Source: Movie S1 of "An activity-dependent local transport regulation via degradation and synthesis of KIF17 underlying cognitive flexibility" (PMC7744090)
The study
The authors use cultured mouse hippocampal neurons, and mice, to ask how neuronal activity acting through NMDA-type glutamate receptors affects KIF17, a microtubule-based motor protein that carries cargo in dendrites.

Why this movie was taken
It follows KIF17 live in dendrites of neurons 7 to 8 days in culture. A lentivirus makes them express KIF17 fused to photoactivatable GFP (PA-GFP-KIF17, shown in white on black), which becomes fluorescent after illumination with a 405-nm laser, done before filming. There are two stacked panels, each showing a dendrite region: upper, labelled DMSO, without NMDA stimulation; lower, labelled NMDA, with 50 µM NMDA in magnesium-free solution. According to the methods, imaging began 1 to 3 min after NMDA was applied. Confocal microscope, 37°C. The clock at the top (min:s) runs from 00:00 to 01:38; 60 frames, about 1.7 s apart. Scale bar 5 µm.

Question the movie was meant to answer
How do the position and brightness of PA-GFP-KIF17 signals in dendrites behave over time, and does this differ with and without NMDA?

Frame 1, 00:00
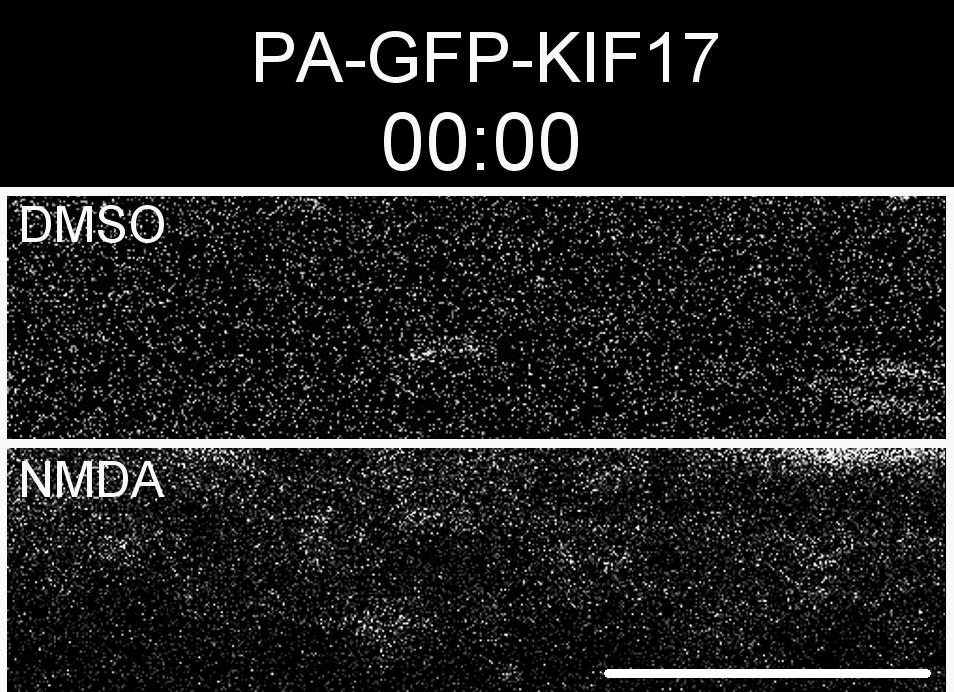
KIF17 is a kinesin-2 motor that works as a homodimer, using ATP to step toward microtubule plus ends. In dendrites it is known to carry vesicles containing the NMDA receptor subunit GluN2B, linked through a Mint1-containing scaffold, and CaMKII phosphorylation of its tail can release that cargo. NMDA-type receptors could therefore feed back on their own transporter: with magnesium absent, their pore is unblocked, so NMDA should let calcium into the dendrite. The experiment asks whether this changes how KIF17 moves or how long its signal lasts. Only molecules photoactivated beforehand fluoresce, so newly made KIF17 should add little, and fading could mean dispersal, departure, degradation or bleaching.

At this moment, the control dendrite holds a short, faint KIF17 streak just over 1 µm long, plus weak elongated signal near one end of the region, barely above the noise. The NMDA-treated dendrite holds several diffuse patches and a stronger accumulation at its margin. These probably represent clustered motors, perhaps on cargo, but no cargo or microtubule marker confirms this. NMDA has already acted for at least a minute, so there is no pre-stimulus baseline, and differences between the two cells cannot yet be attributed to it. One frame cannot distinguish moving from stationary KIF17.

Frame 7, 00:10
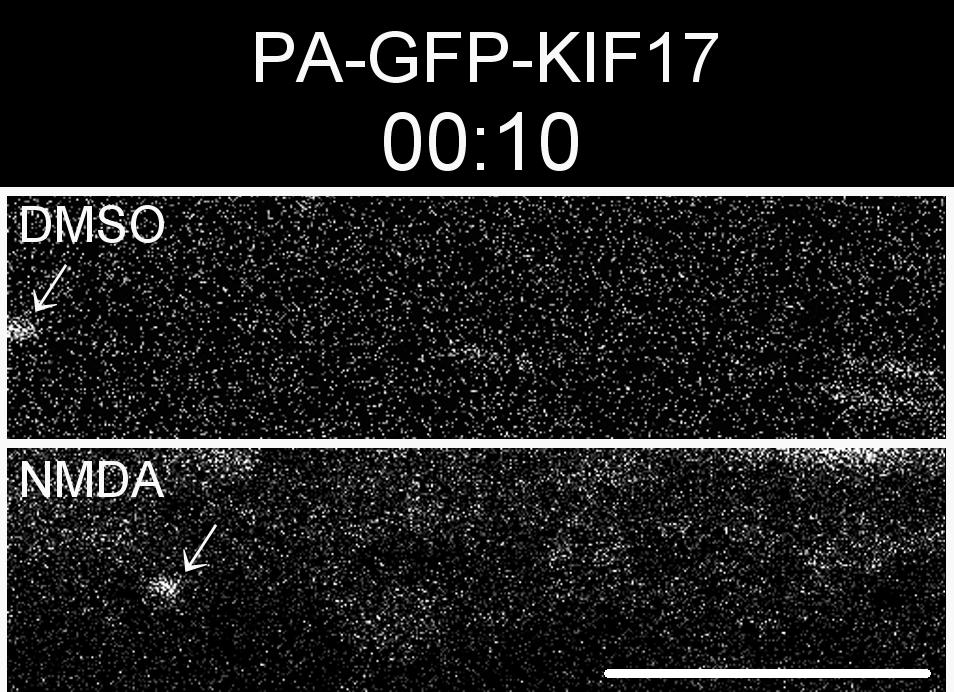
In each dendrite, a compact KIF17 cluster has now come into the filmed region. The NMDA-treated dendrite's cluster enters at about 6 s and covers roughly 2.3 µm by 10 s, first at about 1 µm/s, then at about 0.4 µm/s. A bright, compact spot making two successive steps the same way suggests motor-driven transport along microtubules, probably many KIF17 dimers on one vesicle, and earlier work puts KIF17 in dendrites at a similar speed, under 1 µm/s. So this KIF17 can still travel minutes into NMDA exposure.

The control cluster emerges at about 5 s and moves little by 10 s, perhaps pausing or switching between motors or tracks, although it is still partly outside the region, so its speed is uncertain. One cluster per condition cannot show an NMDA effect, and dendritic microtubules have mixed polarity, so heading alone does not identify the motor responsible. The faint control streak also moves, lying about 0.7 µm further along the cluster's heading at 10 s than at 8 s, while the signal ahead of it and the NMDA dendrite's marginal accumulation stay put. The streak is therefore probably mobile KIF17, the other two non-travelling pools.

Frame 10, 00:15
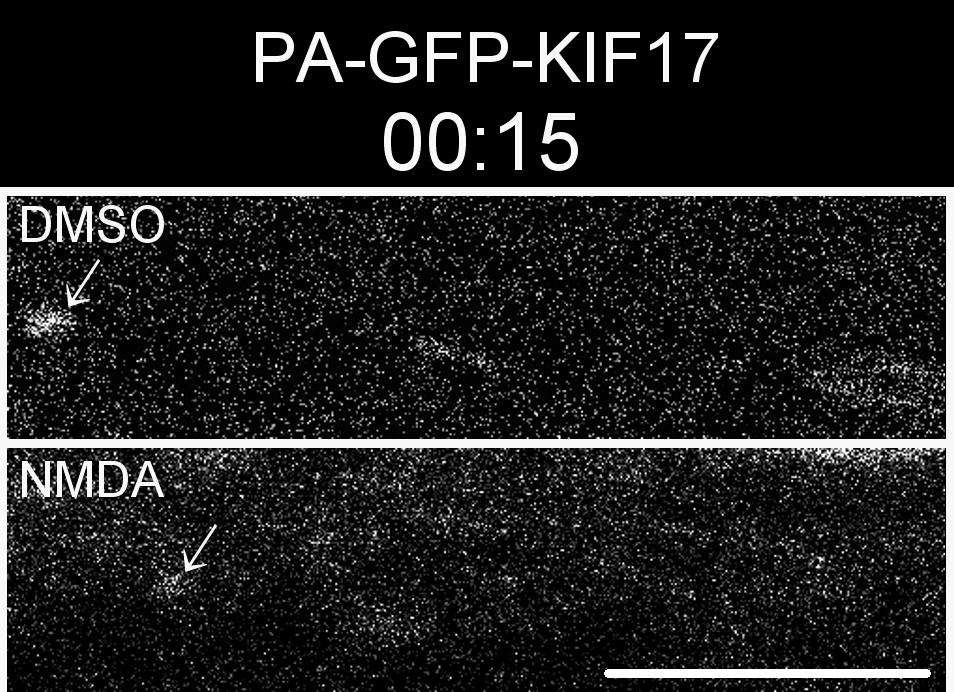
The control KIF17 cluster resumes transport, while the NMDA-treated cluster stalls and begins to lose signal. In the control, the cluster is now wholly inside the region: it advances about 0.5 µm at roughly 0.1 µm/s, mostly before 13 s, and stays bright. So its near halt was a pause, and its slow, intermittent travel could reflect motors rebinding tracks or opposing motors pulling on the same cargo.

The NMDA-treated cluster stays within about 0.1 µm of its 10 s position, looks smaller at 13 s and is faint by 15 s. Its KIF17 may be dispersing, perhaps after calcium-dependent release from cargo, but movement out of focus or local degradation would look similar, and no calcium or cargo signal tests these. Bleaching alone would probably dim it more gradually. The loss must persist to be convincing.

The faint control streak reverses: by 15 s it lies about 0.5 µm back from its 10 s position, now moving against the cluster's heading. The signal ahead does not shift with it, so transport is more likely than movement of the whole dendrite.

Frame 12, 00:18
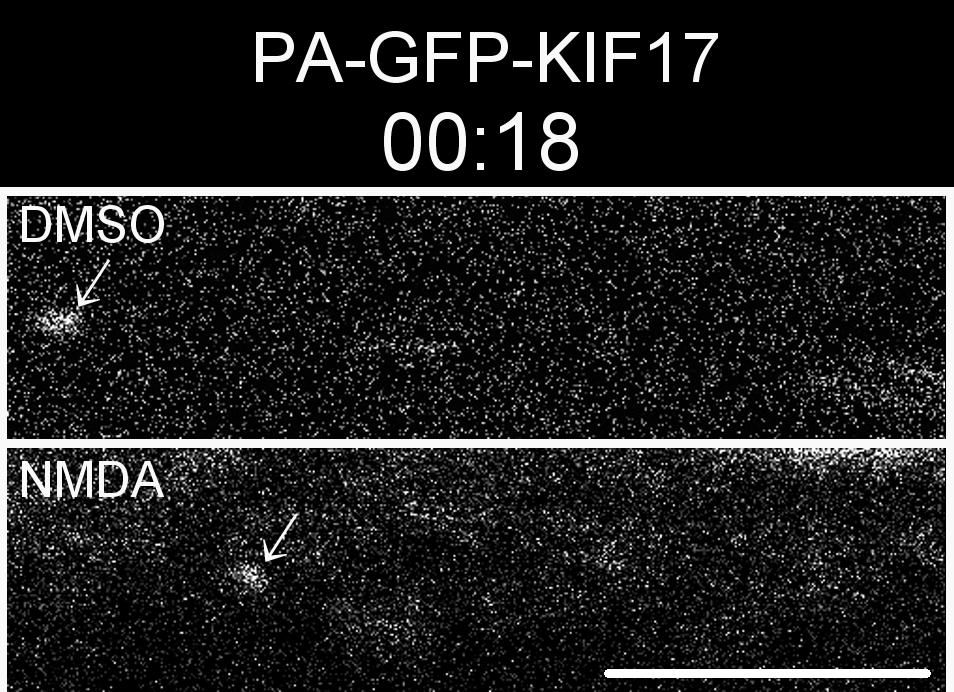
The NMDA-treated dendrite's KIF17 cluster resumes fast transport, so its stall was a pause. It barely shifts up to 16 s, then covers about 1 µm in the same direction by 18 s, roughly 0.6 µm/s. Nothing comparable remains at the old site, which supports this being the same cluster, although a 1 µm step between frames leaves its identity inferred. Diffusion of so large a cluster would rarely give such a directed step, so motors probably re-engaged a microtubule.

The cluster is also compact and bright again, so the dimming I read as possible dispersal did not persist: dispersed or degraded KIF17 would not reassemble and move off this quickly. The cluster more likely dipped out of focus.

The control cluster stays bright and advances only about 0.2 µm, mostly after 16 s. So far the faster traveller is the one in NMDA, with no sign of lasting arrest or signal loss there. The control streak becomes faint but slides about another 0.6 µm back, toward the oncoming cluster, which suggests slow transport the other way.

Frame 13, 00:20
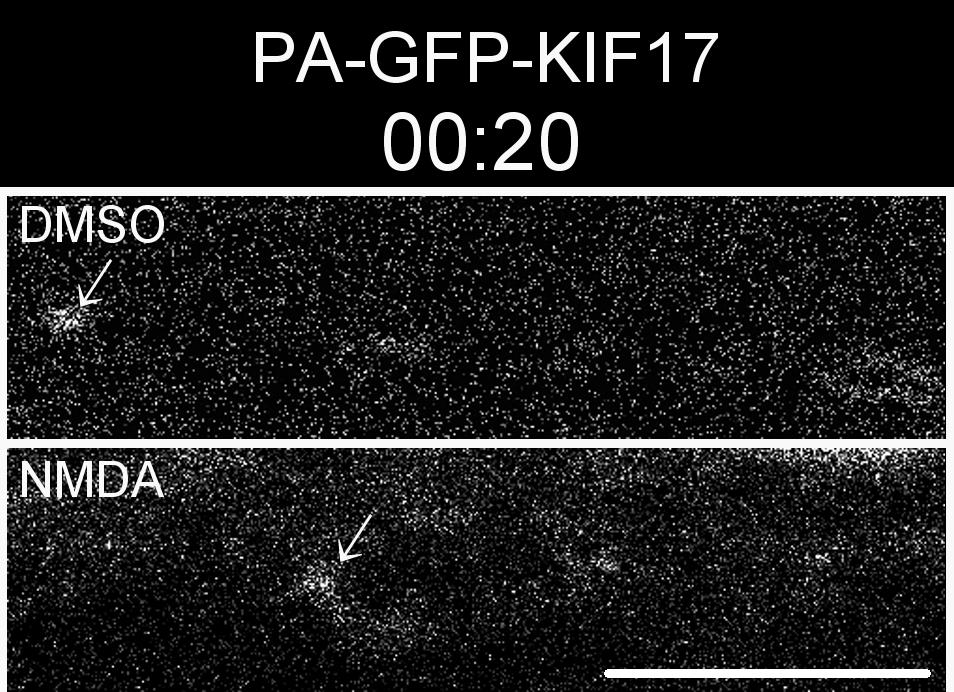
The KIF17 cluster in the NMDA-treated dendrite sustains its run, going another 1.1 µm or so in the same direction at again roughly 0.6 µm/s. Two consecutive steps of matching size and heading strengthen the case that this is one cluster being carried processively, with its motors staying engaged on a microtubule for about 2 µm. At least this cargo-sized assembly is therefore not arrested by minutes of NMDA exposure.

The cluster looks looser than at 18 s, but it has come up beside one of the dendrite's diffuse KIF17 patches, so overlapping signal or movement during the scan could explain that as well as motors detaching. If the two signals merge, its brightness and position will be harder to follow.

The control cluster creeps only about 0.1 µm and stays bright, probably weakly engaged or held by opposing motors. The control streak is again visible above the noise, about 0.4 µm further back, so its dimming at 18 s was not a lasting loss and its slow movement toward the cluster continues.

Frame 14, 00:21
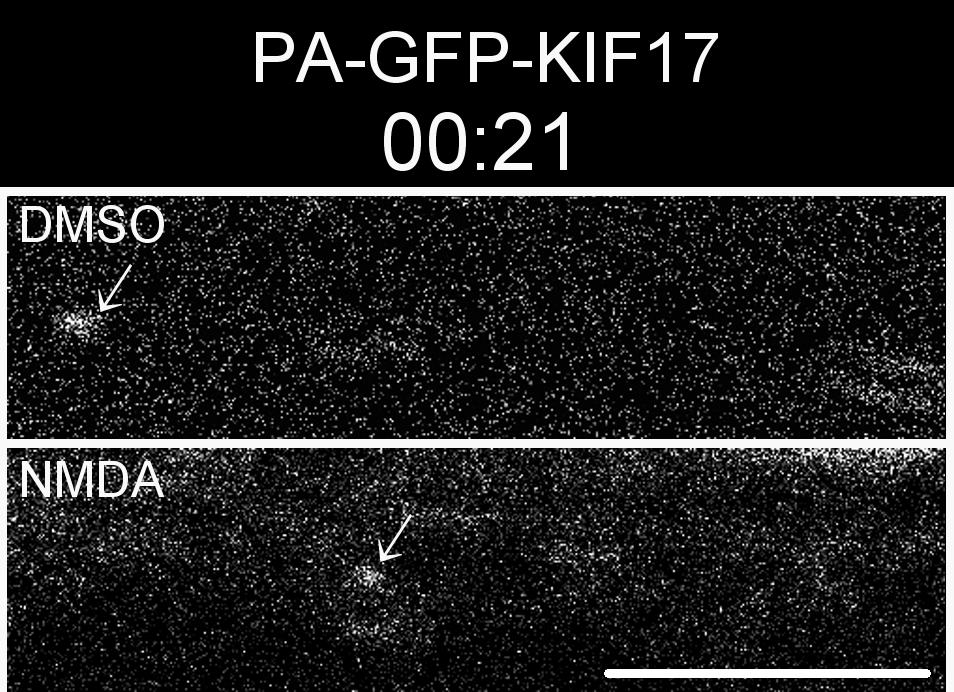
The KIF17 cluster in the NMDA-treated dendrite makes a third consecutive step in the same direction, about 0.8 µm at roughly 0.45 µm/s. That brings the run since 16 s to nearly 3 µm without a reversal. A run this long is more than one KIF17 dimer would be expected to sustain easily, so several motors are probably sharing one cargo, with some holding the microtubule while others rebind. The slight slowing is too small to count as an NMDA effect.

The cluster is compact again and passes alongside the diffuse KIF17 patch, which stays behind as a separate signal. The looseness at 20 s was therefore probably overlap with that patch or movement during the scan, not motors detaching. The cluster looks smaller, but one frame cannot show that it has lost KIF17.

The control cluster stays bright and creeps about 0.2 µm, still near 0.1 µm/s, consistent with weak or opposed motor engagement. The control streak is more diffuse, within its earlier flicker.

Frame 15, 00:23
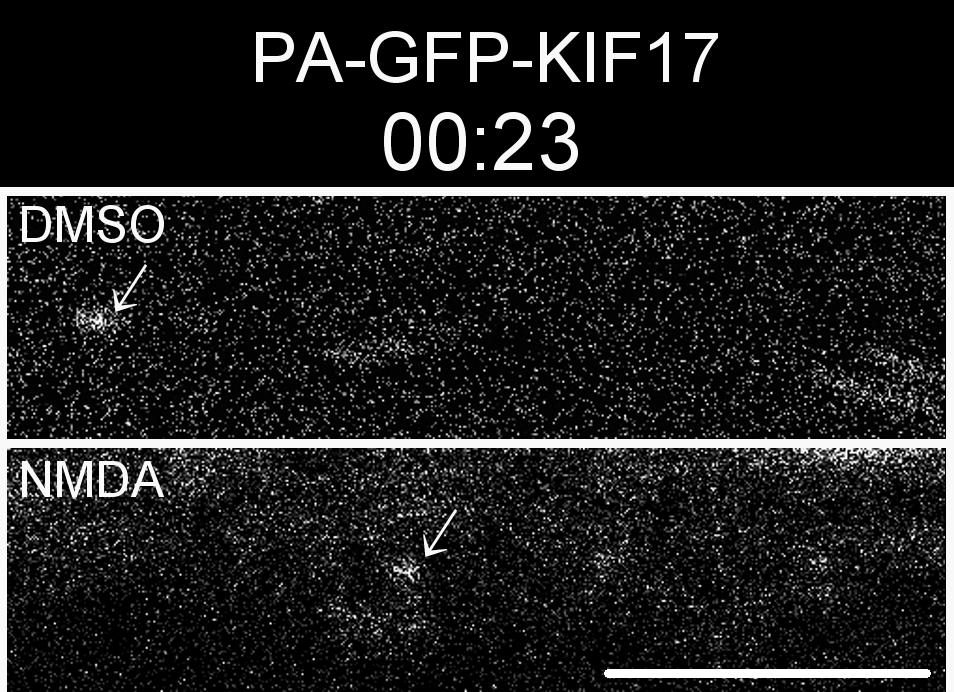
The KIF17 cluster in the NMDA-treated dendrite keeps moving the same way but is losing speed. It advances about 0.5 µm, roughly 0.3 µm/s, after steps of about 0.6 and then 0.45 µm/s, which brings the run since 16 s to nearly 3.5 µm. I called the first slowing too small to matter, but a second drop makes a real deceleration more likely. Fewer engaged motors, an opposing motor or an obstacle on the microtubule could cause it. Because this cluster already slowed, stalled and recovered once, this may be the lead-in to another pause rather than NMDA-driven arrest.

The cluster stays compact and clearly above the noise. Its signal is slightly lower than at 18 s, too small a drop to show KIF17 shedding, and the diffuse patch beside it remains behind.

The control cluster advances about 0.25 µm, near 0.15 µm/s, still slow but without reversing. The two speeds are now closer, showing how much one cluster's speed varies within seconds. The control streak is more distinct again and lies about 1.7 µm back from its 10 s position, too far for flicker, so KIF17 is probably moving both ways in this dendrite.

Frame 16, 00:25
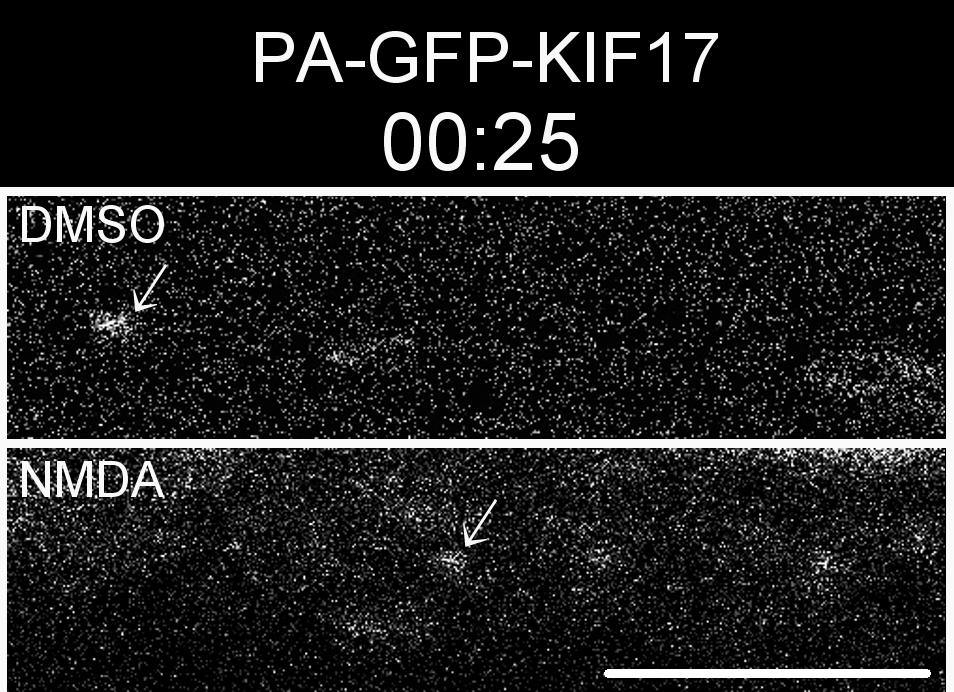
The KIF17 cluster in the NMDA-treated dendrite regains speed, moving about 0.7 µm in the same direction at roughly 0.4 µm/s. Its run since 16 s is now a little over 4 µm with no reversal. The slowing at 23 s was therefore not the lead-in to a pause, as I had suggested, but a brief dip. Such dips would be expected if the number of engaged motors on a shared cargo fluctuates or the cargo squeezes past an obstacle, though neither is visible here. The cluster remains compact but is about a third dimmer than at 18 s. Gradual KIF17 loss or drift in focus could do this, and it has dimmed and recovered before.

Other KIF17 spots further along this dendrite look sharper but have barely shifted, so small focus changes or noise could explain them. The nearest lies just over 2 µm ahead, close to the cluster's path.

The control cluster stays bright and again advances about 0.25 µm, near 0.15 µm/s; a few similar steps are too few to call its slow transport steady. The control streak creeps a further 0.2 µm back, now about 2 µm from its 10 s position.

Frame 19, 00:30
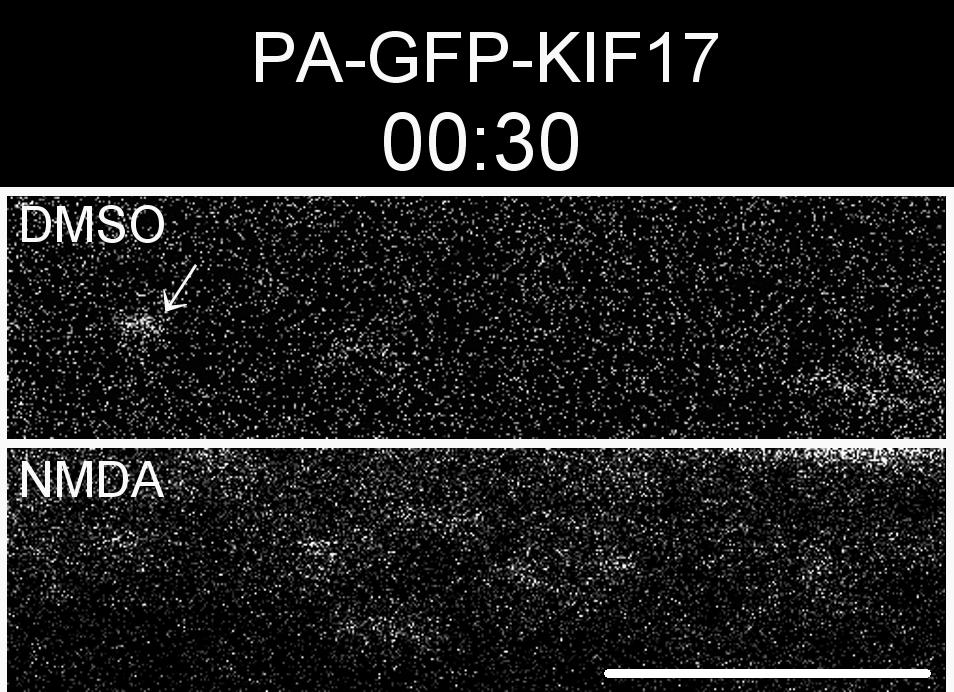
The KIF17 cluster in the NMDA-treated dendrite slows sharply and then loosens. It stays tight and bright at 26 s, but advances only about 0.25 µm per frame up to 28 s, near 0.15 µm/s, and is fainter by then. At 30 s the authors no longer mark it, but a looser patch lies about half a micrometre ahead, a step of about 0.3 µm/s on the same heading. Its total signal is close to that at 28 s, so the KIF17 has spread rather than vanished. Motors or cargo may be coming apart, perhaps by calcium-dependent release, or the cluster may be leaving focus, as it could have done at 15 s; only lasting absence would argue for real loss. A spot appears about 2.5 µm behind, too far for a likely reversal, so it is probably other KIF17.

The control cluster barely moves until 28 s, then steps about 0.4 µm forward and remains visible, though looser, so its transport is stop-and-go. The control streak stays where it was at 25 s.

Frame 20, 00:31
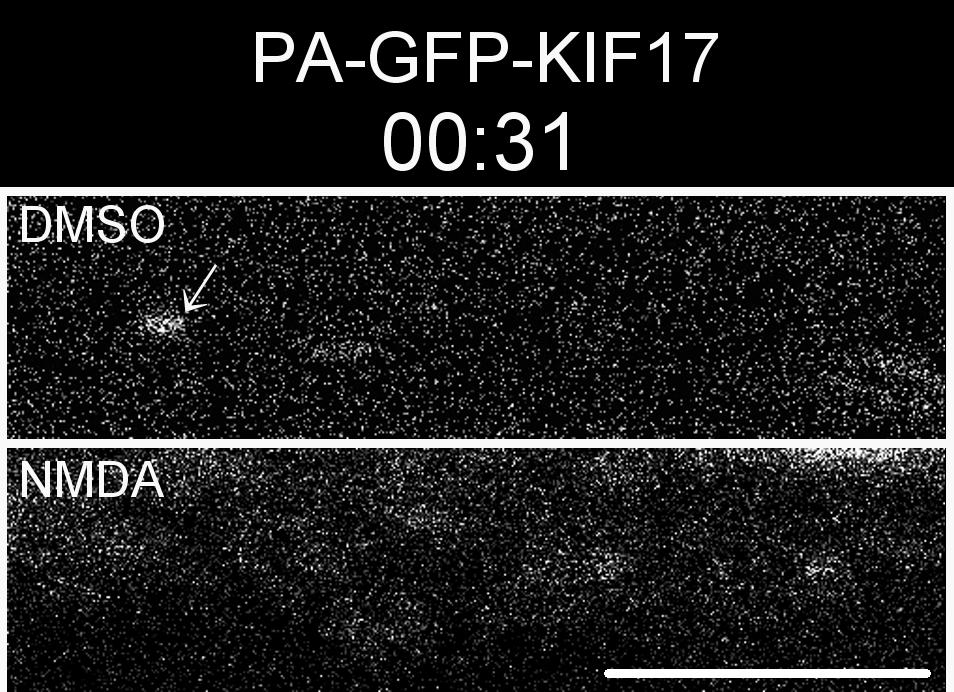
The control KIF17 cluster keeps travelling and becomes compact and bright again. It advances about 0.3 to 0.4 µm, roughly 0.2 µm/s, a second step of similar size in the same direction, so its motors have probably re-engaged more effectively after the near halt before 28 s. Its looseness at 30 s was therefore not KIF17 loss, but probably defocus or noise. The control streak sharpens and shifts slightly toward the cluster, continuing its slow backward drift of about 2 µm since 10 s.

The NMDA-treated dendrite's cluster persists as a loose patch that creeps about 0.2 µm further on the same heading, roughly 0.1 µm/s, although the authors mark nothing there. It is more diffuse but still clearly above background, so this looks like an assembly loosening while partly carried rather than abrupt degradation. A compact KIF17 spot lies just over 1 µm ahead, but it was already there at 30 s, so it is not the cluster. Dispersal, proteolysis and leaving focus all remain possible. The spot seen behind at 30 s has gone, so it was probably a fleeting signal.

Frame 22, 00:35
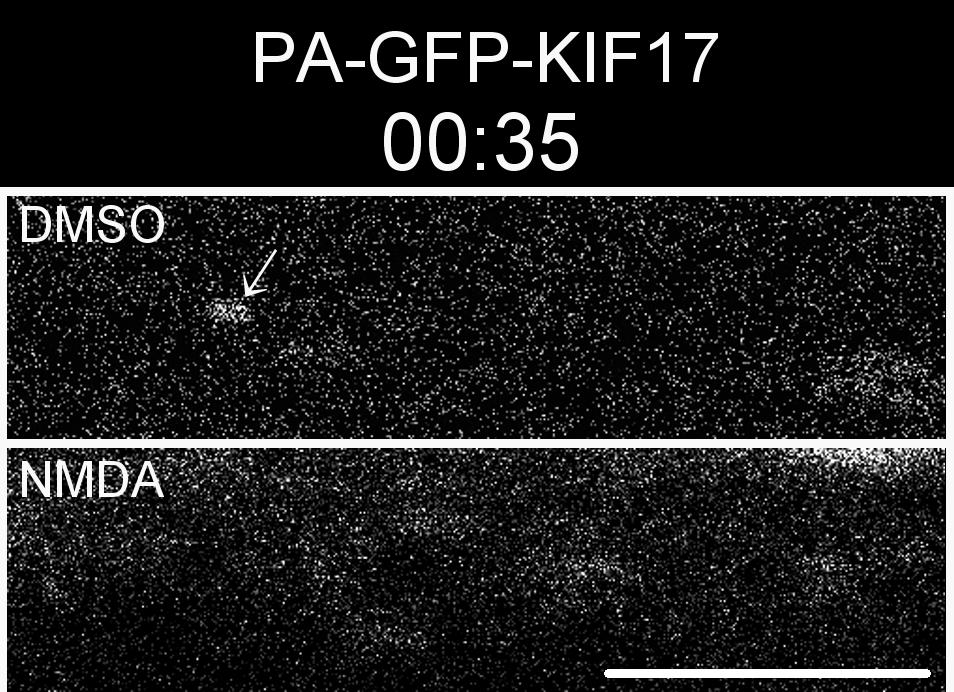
The control KIF17 cluster is speeding up: it moves about 0.4 µm by 33 s and another 0.6 µm by 35 s, rising from roughly 0.2 to 0.35 µm/s in the same direction. It stays compact and bright, so its motors probably have firmer hold of the microtubule, or an opposing motor has let go. This speed falls within the range of the NMDA-treated cluster's earlier run, so the two conditions no longer look different in peak pace. The control streak drifts about 0.4 µm toward the cluster and fades, as it has before.

The NMDA-treated dendrite's cluster is spread out but not gone: its loose patch creeps on by another 0.3 to 0.5 µm and comes up against the nearer stationary spot. Its total signal is about what it was at 28 s, so until now KIF17 has spread more than it has been lost, and some motors may still hold a track. The marginal accumulation brightens by about a fifth over the same seconds while this dendrite shifts slightly sideways, so a small change in position or focus could be contributing to the cluster's loosening.

